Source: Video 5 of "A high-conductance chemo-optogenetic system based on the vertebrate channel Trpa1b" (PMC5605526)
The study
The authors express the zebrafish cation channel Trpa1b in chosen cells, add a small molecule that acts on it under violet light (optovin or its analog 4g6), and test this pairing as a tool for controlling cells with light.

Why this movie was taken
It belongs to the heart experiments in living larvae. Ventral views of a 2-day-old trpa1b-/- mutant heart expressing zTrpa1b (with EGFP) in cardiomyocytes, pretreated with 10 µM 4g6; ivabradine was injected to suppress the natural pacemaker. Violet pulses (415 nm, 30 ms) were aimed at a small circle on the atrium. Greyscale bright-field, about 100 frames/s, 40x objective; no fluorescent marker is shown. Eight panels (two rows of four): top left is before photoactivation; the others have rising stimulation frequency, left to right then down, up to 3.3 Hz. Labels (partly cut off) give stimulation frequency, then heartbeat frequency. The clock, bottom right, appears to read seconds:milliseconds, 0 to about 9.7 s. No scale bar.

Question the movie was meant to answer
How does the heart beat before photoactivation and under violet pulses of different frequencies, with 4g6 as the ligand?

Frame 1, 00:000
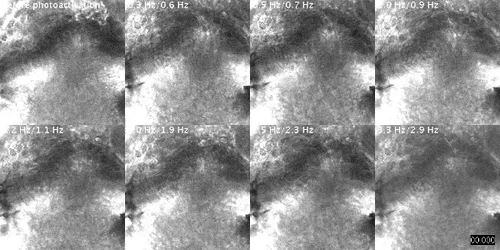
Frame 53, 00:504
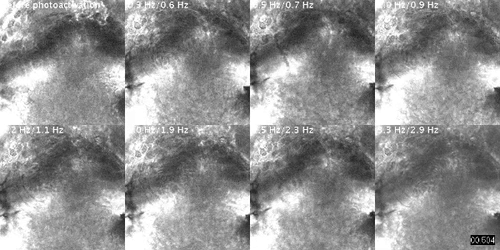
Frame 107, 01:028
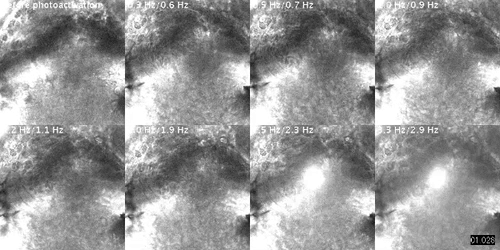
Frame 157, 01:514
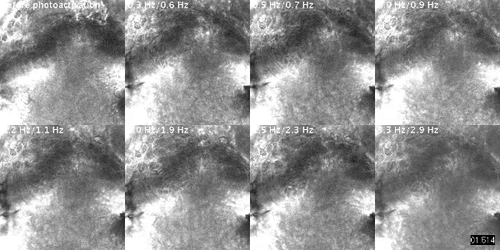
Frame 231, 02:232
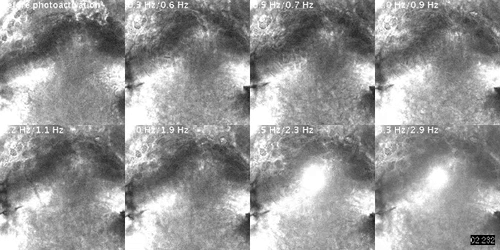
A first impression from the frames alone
Wenckebach-like failure of light capture: lag grows, one pulse fails, the next is answered fast. Seen: the pulse-to-contraction lag rises from about 0.16 s to 0.23 s, the pulse at 2.21 s lands during a contraction and gets no beat, and the 2.52 s pulse is answered after about 0.14 s. Later failures are also followed by short lags, and lags near 0.3 s occur between them. Established: conduction or latency that lengthens until a beat drops, then resets, is the signature of stimulation during incomplete recovery. Inference: the delaying step lies between zTrpa1b current in the patch and atrial excitation, so the site could be the patch-to-atrium junction (exit block), slow approach to threshold, or excitation-contraction coupling. The background predicts only that capture falls short, not this structure.

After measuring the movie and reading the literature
Light-paced fish heart skips beats after growing delays
In one larval heart flashed 3.3 times a second, the beat comes later and later after the flash until one flash, in four of five clear or ambiguous failures landing just as the heart contracts, gets no beat, and the next flash is answered promptly.

First, what stands against the reading. At 2.5 Hz a pulse at 9.03 s also gets no beat, but the lags before it were falling and the heart had 0.20 s to recover. At 3.3 Hz three captured pulses have recovery times as short as the failed ones. The first half of the 3.3 Hz series, taken alone, does not differ significantly from free beating (p = 0.10). The site of delay cannot be tested in these bright-field files.

What is seen: at 3.3 flashes per second, five of 32 pulses go unanswered. In the first run the lag grows from 0.15 to 0.25 s over seven beats; the 2.21 s pulse lands about 0.05 s after a contraction's half-rise and fails; the next is answered after 0.13 s. Similar failures occur at 6.42, 7.61 and 8.81 s. The fifth, near 4.02 s, looks like a slip of phase and its assignment is uncertain. The longest lag comes last in five of five complete runs, though one run is not smooth. So the reader's observation is confirmed in this recording.

A heart beating freely a little slower than the flashes would also show a sawtooth. Shuffling the beat intervals tests this: the real lag depends less steeply on recovery than in shuffled series (-0.48 against -0.68, p = 0.0006), and this holds for four matching rules and a second wall region. Beats are therefore tied to flashes, though loosely. A recovery curve fitted only to 2.0 and 2.5 Hz predicts the 3.3 Hz lags to 0.035 s, better than their mean (0.056 s), although the reverse fit is about 0.02 s short.

Inference: stimulation during incomplete recovery best explains the 3.3 Hz groups. It explains four of the six failures at 2.5 and 3.3 Hz well. Chance failure near threshold may explain the 2.5 Hz one, and dimmer glow at 3.3 Hz may contribute. Exit block, slow approach to threshold, AV block and failed contraction remain untested; after four failed pulses the wall only relaxes and no other chamber is seen.

The paper plots the rate shortfall (Fig. 5d) and one lost beat in a human cell (Fig. 5f), with no lag sequence in the passages read. Video 4 could not test it. Wenckebach grouping is long known. This is one recording of one larva: a new case of a known kind. Voltage imaging on failed pulses is the needed test.

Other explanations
1. Free or weakly driven beat near 2.8 Hz drifting past flashes (4g6 current decays with tau 7.1 s in HEK cells). FOR: intermediate slope, phase slip near 4.02 s, first half p = .10. AGAINST: p = .0006 overall; pauses near .47 s. As whole story .1; as contributor likely.
2. Occasional all-or-none failure near threshold, without lag growth. FOR: the 2.5 Hz failure; recovery overlap of captured and failed pulses; weaker glow at 3.3 Hz (spot 114 against 123-139, halo 32 against 38-54, partly saturated). AGAINST: order of lags in the 3.3 Hz runs. About .15.
3. AV-nodal Wenckebach if the wall is ventricle (a site variant of the main reading). FOR: lags of .13-.29 s are long for direct capture; chamber identity rests on the authors. AGAINST: moving wall beside the spot, field moves nearly together, no earlier chamber seen; an out-of-focus chamber is not excluded. About .12.
4. Excitation without contraction. Mechanical readout only, so untested. About .15 for failed beats.
5. Timing artefact. AGAINST: pulse times regular to 5.5 ms SD.

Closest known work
Nearest opened: PMC5605526 (source, passages and Fig. 5). Same movie; shortfall plotted. Left as new: the order of lags and grouped failures at 3.3 Hz, in one larva.
PMC8249938 (passages opened): optical pacing of human cardiomyocyte layers; incomplete capture appears as alternans or 2:2; no Wenckebach text returned. Different tool, tissue and pattern.
PMC5400084 (passages opened): rabbit heart losing 1:1 capture under mechanical pacing at 3 Hz. Different stimulus; no Wenckebach text returned.
PMC8733579 (keyword read): zebrafish cardiac optogenetics review; searched terms returned no match.
PMC12905712 (search result only): sinoatrial exit Wenckebach in a patient; same class of grouped failure.
PMC11604727 (search result only): Luciani-Wenckebach periods first shown in isolated frog heart, 1873. The phenomenon is old and general.
Classical periodically driven heart-cell work was searched for and not found in this collection.

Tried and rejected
My earlier statement that the 2.5 Hz panel had no failure: wrong, corrected after a check and checked in checks.
Rank correlation of lag with recovery (rho -.80) and 'smallest first, largest last': rejected as proof, since free beating also gives them. Circular-linear dependence of interval on phase: p = .056, weak. First half of the 3.3 Hz series alone: p = .10.
Sharp refractory threshold: rejected, captured and failed recovery times overlap.
Local patch movement or second chamber after failed pulses: none seen. Small local movement near the spot at 1.0 Hz, absent at 1.2 and 2.0 Hz, among slow drifts: not used.
Video 4 as control: flash train not recovered in two attempts.

